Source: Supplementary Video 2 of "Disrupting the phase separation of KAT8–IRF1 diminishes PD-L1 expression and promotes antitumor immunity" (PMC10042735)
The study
The authors work on KAT8, a histone acetyltransferase, and IRF1, a transcription factor induced by interferon-gamma, in human cancer cells. They ask how the two proteins associate and which parts of each are involved, including regions predicted to be disordered.

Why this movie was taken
It tests the predicted disordered regions in live HEK293T cells. KAT8 residues 1-68 are fused to mEGFP and Cry2, a plant protein that self-associates in blue light; IRF1 residues 115-325 are fused to mCherry and Cry2. The constructs were transfected separately or together. Only the mEGFP channel (green, the KAT8 fragment) is shown; Videos 1 and 3 are the mCherry and merged channels, so this cell probably carries both constructs, but the caption does not say so. A 488-nm laser illuminated the cells every 10 s, with spinning disk confocal images every 10 s. There are 31 frames; the printed clock runs from 0 to about 5 min. No scale bar is given.

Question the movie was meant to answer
Does the distribution of the KAT8 fragment change during repeated blue-light illumination, and if so, how and when?

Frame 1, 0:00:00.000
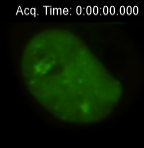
The KAT8 fragment is mostly dispersed through the nucleus of one HEK293T cell: mEGFP fills a smooth-edged compartment and is barely detectable outside it. The companion mCherry recording of the same cell shows the IRF1 fragment in this compartment and, more dimly, in the cytoplasm around it, so the cell carries both constructs. Full-length KAT8 acetylates histones, notably H4K16, but this construct keeps only the first 68 residues, predicted to be disordered, so the movie tests assembly rather than catalysis. Cry2 supplies the switch. Its flavin absorbs blue light, and the protein then oligomerises within seconds and relaxes over minutes in the dark, so pulses every 10 s should keep it largely active. Linking many disordered tails raises their local valency; if they attract one another, or the IRF1 fragment, the dispersed pool could condense into droplets.

The starting state is not uniform. The fragment is partly depleted from one clear dark pocket and a fainter one, probably nucleoli, and is enriched in an irregular, lobed patch beside them, in a second patch toward the opposite end, and in a few faint foci. These could reflect binding to existing nuclear structures or assembly of the overexpressed fusion before the recording. Because exciting mEGFP also activates Cry2, this is not a strictly dark baseline. New, rounded foci forming as the surrounding nucleoplasm dims would indicate light-driven condensation.

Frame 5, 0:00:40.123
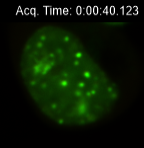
The KAT8 fragment is condensing out of the nucleoplasm under blue light. By the second image, at 10 s, many small faint foci are scattered through the nucleus; by 40 s several are larger, rounder and much brighter, while the nucleoplasm between them has dimmed. This fits Cry2 oligomerisation raising valency until the fusion nucleates at many sites and soluble molecules feed the foci. Bleaching may add to the dimming, but cannot explain the brightening foci. Two of the strongest or clearest foci grew near spots already faintly visible at the start, so these probably acted as seeds.

Coarsening has begun: near the nuclear centre, two neighbouring foci at 20 s become one elongated body at 30 s and a more compact one at 40 s, suggesting liquid-like fusion, although 10 s sampling misses the contact itself. The lobed patch stays irregular, so it behaves differently from the new droplets. Without a Cry2-only control here, Cry2's own clustering and any IRF1 contribution remain unresolved.

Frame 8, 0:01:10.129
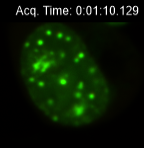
The KAT8 fragment has moved from widespread nucleation to growth and coarsening. Established droplets, including the central one and those near one nuclear end, brighten or enlarge while the nucleoplasm dims further, consistent with continued uptake of soluble fusion protein. Two small neighbouring foci at 40 s are replaced by one brighter, round focus at 50 s, probably by coalescence. Elsewhere, a compact focus looks two-lobed at 60 s and elongated at 70 s, as if merging with a neighbour but not yet relaxed. Another pair draws closer but stays separate, so proximity alone has not yet produced fusion.

The lobed patch also brightens without rounding up, and the second patch becomes brighter and more compact. Both may recruit activated fusion protein, perhaps onto a nuclear scaffold. The nucleus's tapered end retracts in this optical section and its two foci disappear, while a bright focus near that side shifts and dims; motion out of focus is likelier than dissolution.

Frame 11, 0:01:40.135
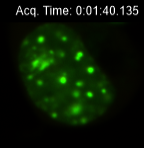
The condensates are now evolving mainly by collision and coalescence, with no new wave of nucleation. Near one nuclear end, two separate droplets approach by 80 s and are replaced by one larger, slightly elongated droplet at 90 s, nearly round at 100 s. That behaviour fits liquid with surface tension, although the merging itself fell between images.

Fusion is not uniformly fast. The pair that had stayed apart now touches, forming a necked dumbbell at 100 s, and the elongated body seen at 70 s changes orientation without becoming round. Slower relaxation could reflect more viscous or tethered contents, or droplets partly overlapping in depth.

Foci also reappear as the tapered end broadens again, supporting the earlier reading of motion through focus. The droplet that shifted and dimmed at 50 s stays faintly visible in one place along the nuclear flank and abruptly brightens there between 90 and 100 s: it left focus and came back, and did not dissolve. The same kind of motion probably explains a droplet near the opposite nuclear end fading over 30 s. The lobed patch still does not round up, consistent with binding to a scaffold.

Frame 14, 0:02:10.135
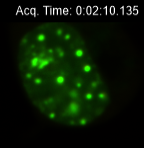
The KAT8-fragment condensates now show their clearest liquid behaviour. The necked dumbbell seen at 100 s loses its neck to become a smooth ellipse at 110 s, then a single round droplet, larger than either parent, by 120 s. The contents must therefore flow and mix under surface tension over roughly 10-20 s, which makes my earlier alternatives for this pair, tethering or overlap in depth, unlikely. Viscosity probably sets this pace. The slightly elongated droplet nearer the tapered end also rounds up.

At the tapered end, two foci touch at 110 s, but only one is clear at 120 s and a faint flank returns by 130 s. With the nuclear edge moving again, focus shifts explain this as well as fusion does.

Established droplets persist without obvious new nucleation, and the nucleoplasm between them barely dims over these 30 s. The soluble pool has probably become too dilute to start new droplets, although it need not be exhausted: existing droplets could still draw on it. The lobed patch remains bright and elongated while free droplets round up beside it, strengthening the case for a scaffold or less fluid assembly.

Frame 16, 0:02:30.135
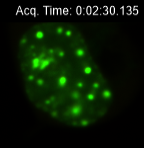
The KAT8-fragment condensates remain in slow coarsening, with no obvious new nucleation and a nucleoplasm that stays dim. The central droplet, round at 130 s, stretches into an ellipse at 140 s; by 150 s it is a rounder bright body with a dimmer tail. A settled liquid drop should not elongate by itself, so it has probably met a second droplet from above or below the optical plane. The tail suggests that the two still overlap in depth or have not fully merged.

At the tapered end, the droplet with the faint flank blurs at 140 s and returns as one larger, round body at 150 s. That makes fusion of the earlier pair more likely, although its change in focus hides the merging. Near the lobed patch, a two-lobed focus becomes single without clearly brightening, so the fainter partner may simply have left focus. The patch itself stays angular, while the second patch becomes more compact, with a brighter core in a haze.

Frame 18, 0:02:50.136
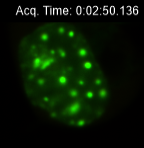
The KAT8-fragment condensates keep changing shape, while nuclear deformation now accounts for much of their movement. The central droplet loses its dim tail by 160 s, when it is still an ellipse, and is round by 170 s. The round body is, however, no larger than before it stretched, whereas the dumbbell that fused by 120 s clearly outgrew its parents. Overlap of two droplets in depth, with one sliding behind the other or out of focus, is therefore at least as likely as completed coalescence.

Near the lobed patch, the focus that had become single regains its fainter partner at 160 s and the two remain joined at 170 s. The partner had therefore probably left focus, not fused. Two bright droplets along one nuclear flank draw closer but stay separate as the nearby edge shifts.

The lobed patch keeps its elongated, angular parts. The second patch brightens at 160 s, then dims and elongates, so its earlier compaction was not stable rounding; it too may be scaffolded or changing focus. Two very faint foci near the nuclear centre could be late nucleation or droplets entering focus.

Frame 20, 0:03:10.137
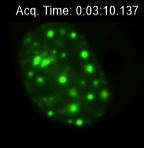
The nucleus is rotating by about 3 degrees and carrying the KAT8-fragment condensates with it, while their fusion has paused. Most droplets around the periphery shift in one rotational direction about the almost stationary central droplet, so much of this motion is shared rather than independent diffusion. Cytoskeletal forces on the nucleus or movement of the cell could drive it. The largest droplet at the nuclear end nearer the lobed patch travels farthest, more than twice what the shared rotation would give it, and a smaller one near the tapered end drifts its own way, suggesting local deformation or some mobility of their own.

The flank pair remains separate; its members slightly elongate in turn, and the first rounds up again by 190 s. Near the lobed patch, the fainter partner disappears again without brightening the main focus, so I still see no fusion there. The two very faint central foci become a diffuse streak rather than growing, arguing against late nucleation. Other foci sharpen or fade in different regions, as expected if the nucleus also tilts.

The second patch becomes compact again but keeps its haze; the lobed patch stays angular.

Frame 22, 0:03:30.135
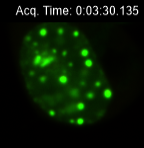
The KAT8-fragment droplets now move partly independently of the nucleus, but I see no clear fusion. At the nuclear end nearer the lobed patch, the largest droplet shifts one way while another, two droplets along, shifts the opposite way, which rigid rotation cannot produce. Local chromatin movement or diffusion through softer nucleoplasm probably contributes. The flank pair closes abruptly by 200 s, then stays separate and round at 210 s. They may be held apart by chromatin, or lie at slightly different depths.

The second patch stretches at 200 s, and by 210 s a sharp, round droplet lies at one end of a dim haze. My reading of it as one scaffolded patch now looks too simple: it probably includes a mobile droplet overlapping a separate diffuse assembly.

A droplet at the nuclear edge brightens sharply as neighbours fade, and the central streak gives way to a small focus; both fit movement through focus better than growth. The lobed patch stays angular, with one part becoming more bar-like.

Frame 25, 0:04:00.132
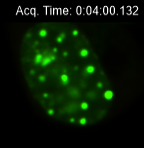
The KAT8-fragment droplets now move apart more than they merge. The flank pair, about half a droplet diameter from contact at 210 s, separates mostly by 220 s and then widens slowly, with both members round. Close approach therefore did not commit them to fusion, probably because chromatin kept them apart or they lay at different depths. A droplet also moves clear of the diffuse second patch, supporting my view that these are two assemblies. Foci at the tapered end spread slightly, so nuclear deformation probably contributes.

The central droplet again gains a dim tail, on the same side as before, while its bright body shrinks slightly. That return strengthens the reading of two neighbouring droplets shifting past each other in depth.

A focus brightens beside a fading one at the nuclear end opposite the taper, and another sharpens within a haze; focus changes are likelier than new nucleation. The edge droplet, the one standing where two tapered-end foci came together, becomes round and is now clearly the largest in view, through relaxation, growth or better focus. The lobed patch resolves a small node but still does not round up.

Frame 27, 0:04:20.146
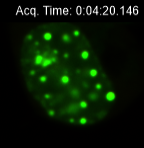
The KAT8-fragment condensates keep rearranging without a clear new round of nucleation, while the nucleoplasm dims slightly further. The central droplet loses its tail by 250 s and is round at 260 s, but its body is no larger than while it had the tail. With no gain in size to show for a merger, two droplets realigning in depth explain this better than renewed coalescence.

At the nuclear end opposite the taper, the bright focus and its fainter partner seen at 240 s turn relative to each other and dim together at 250 s, then form one broad, blurred body at 260 s. They may have fused while leaving focus, or now overlap along the optical axis.

At the same nuclear end, the largest droplet travels much farther than its neighbours, so it has some mobility beyond shared nuclear motion. The flank pair separates slightly more, making imminent fusion unlikely. The lobed patch's bar shortens modestly but stays elongated, still unlike a freely relaxing droplet.

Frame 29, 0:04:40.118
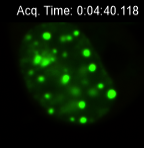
The KAT8-fragment condensates show no clear fusion and no new wave of foci in this interval: droplets shift and turn past one another. At the nuclear end opposite the taper, the broad body seen at 260 s sharpens into one tilted focus at 270 s and splits into two separate foci by 280 s. The pair had therefore overlapped along the optical axis and had not fused.

The central droplet stays round at 270 s, then stretches and regains a dim tail at 280 s, again on the same side. This repeated loss and return favours two droplets realigning in depth, although a fresh encounter remains possible.

Along the flank, the second member of the flank pair moves steadily back toward its partner and away from its neighbour on the other side, so it is not simply carried by nuclear rotation. Having separated, the pair is closing again without merging; such back-and-forth motion fits droplets caged by slowly shifting chromatin. The lobed patch has become more compact but remains two blunt, elongated bodies, still favouring a scaffold or a less fluid assembly.

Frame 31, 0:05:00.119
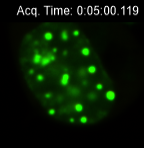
The KAT8-fragment condensates end the recording as persistent, mobile droplets in a depleted nucleoplasm, still without a confirmed late fusion. The central body changes from an ellipse to a necked dumbbell with two similarly bright lobes at 300 s. It therefore probably holds two droplets that never fully merged; whether they are now fusing is unresolved.

At the nuclear end opposite the taper, the separate pair swings round and ends as one two-lobed body, touching or overlapping. The flank pair moves farther apart again, and the droplet beside the second patch shifts independently of its haze, probably with local chromatin. The lobed patch is now two short, blunt bodies that abut without merging.

Overall, bright droplets form within about 40 s, but condensation continues to the end: the nucleoplasm between droplets dims by about a fifth by 40 s, a third by 120 s and nearly half by 300 s, while total nuclear mEGFP changes little. That argues for transfer into condensates more than bleaching. Liquid-like fusion is clearest around 100-120 s; later the droplets mainly rearrange and slowly enlarge. Dense chromatin probably limits encounters; what IRF1 or Cry2 alone contributes cannot be judged from this channel.

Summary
Cry2 oligomerises under blue light, bringing many KAT8 1-68 tails together so that weak attractions can condense them. At 0 s the fusion is mostly dispersed through the nucleus, partly depleted from nucleolus-like pockets, with two enriched patches and a few faint foci. Small foci appear by 10 s, and several are bright and round by 40 s; some grow near pre-existing foci, probably seeds. The nucleoplasm between foci dims by about a fifth by 40 s, a third by 120 s and nearly half by 300 s, while total nuclear mEGFP never falls by more than a tenth. Soluble protein is therefore moving into condensates, with little room for bleaching.

Nucleation is over within about a minute, and the number of foci in view then stays near twenty. The clearest fusion runs from a necked dumbbell at 100 s to a smooth ellipse at 110 s and one round droplet at 120 s, implying liquid contents. Another fusion is likely at the tapered end by 150 s. Afterwards droplets mainly rearrange and slowly enlarge as the nucleus rotates and deforms. Close pairs separate, and the central body, which repeatedly gains and loses a tail, ends as two lobes at 300 s. Chromatin probably limits encounters. The lobed patch compacts but never rounds up.

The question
Yes. During repeated illumination, the KAT8 fragment shifts from mostly dispersed to many bright foci in a dimmer nucleoplasm. The change begins by 10 s, is obvious by 40 s and is still progressing slowly at 300 s; comparing 0 s with 100 s shows it plainly. The frames at 100-120 s support liquid-like behaviour, chiefly through one well-followed fusion.

The movie answers whether, how and when clearly for this cell, but the cause only partly. It has no unilluminated control or dark recovery, and assembly already existed at 0 s. The companion mCherry channel shows the IRF1 fragment in the same foci, but as both fusions carry Cry2, this does not prove that the tails attract each other, and it means this cell cannot show whether residues 1-68 suffice. Elsewhere, mCherry-Cry2 alone stayed diffuse in HEK293T cells (PMC13604679), but Cry2 clustering varies with the fluorescent tag (PMC5482817), so an mEGFP-Cry2 control is still needed.

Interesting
1. The lobed patch beside the nucleolus-like pockets exists at 0 s, brightens, and draws in from a ragged, branched outline to two short, blunt bodies that abut for minutes without merging, while nearby droplets are round. It may be fusion protein bound to a nuclear scaffold, or a gel-like assembly. I am confident of the difference, unsure of its cause. Photobleaching recovery in patch and droplets, with nucleolar, speckle and chromatin markers, would test this.

2. Fusion becomes rare after about 150 s although droplets still move and grow. The flank pair closes to about half a droplet diameter from contact at 200-210 s, separates, approaches again by 280 s and parts once more. Chromatin may cage droplets, or they may pass at different depths; in other cells, altering chromatin with a deacetylase inhibitor slows the growth of light-induced condensates (PMC12254321). I am moderately confident of the change. Fast three-dimensional imaging with labelled chromatin, before and after loosening it, would distinguish these.

3. The edge droplet is the largest single droplet in view from 220 s to 300 s, about one and a half times the area of the next. It stands where two tapered-end foci came together by 150 s, so fusion could explain it; favoured growth at the nuclear periphery, or unusually good focus, could too. I am fairly confident of the size, not of the cause. Volume measurements in many nuclei with a lamina marker would tell.

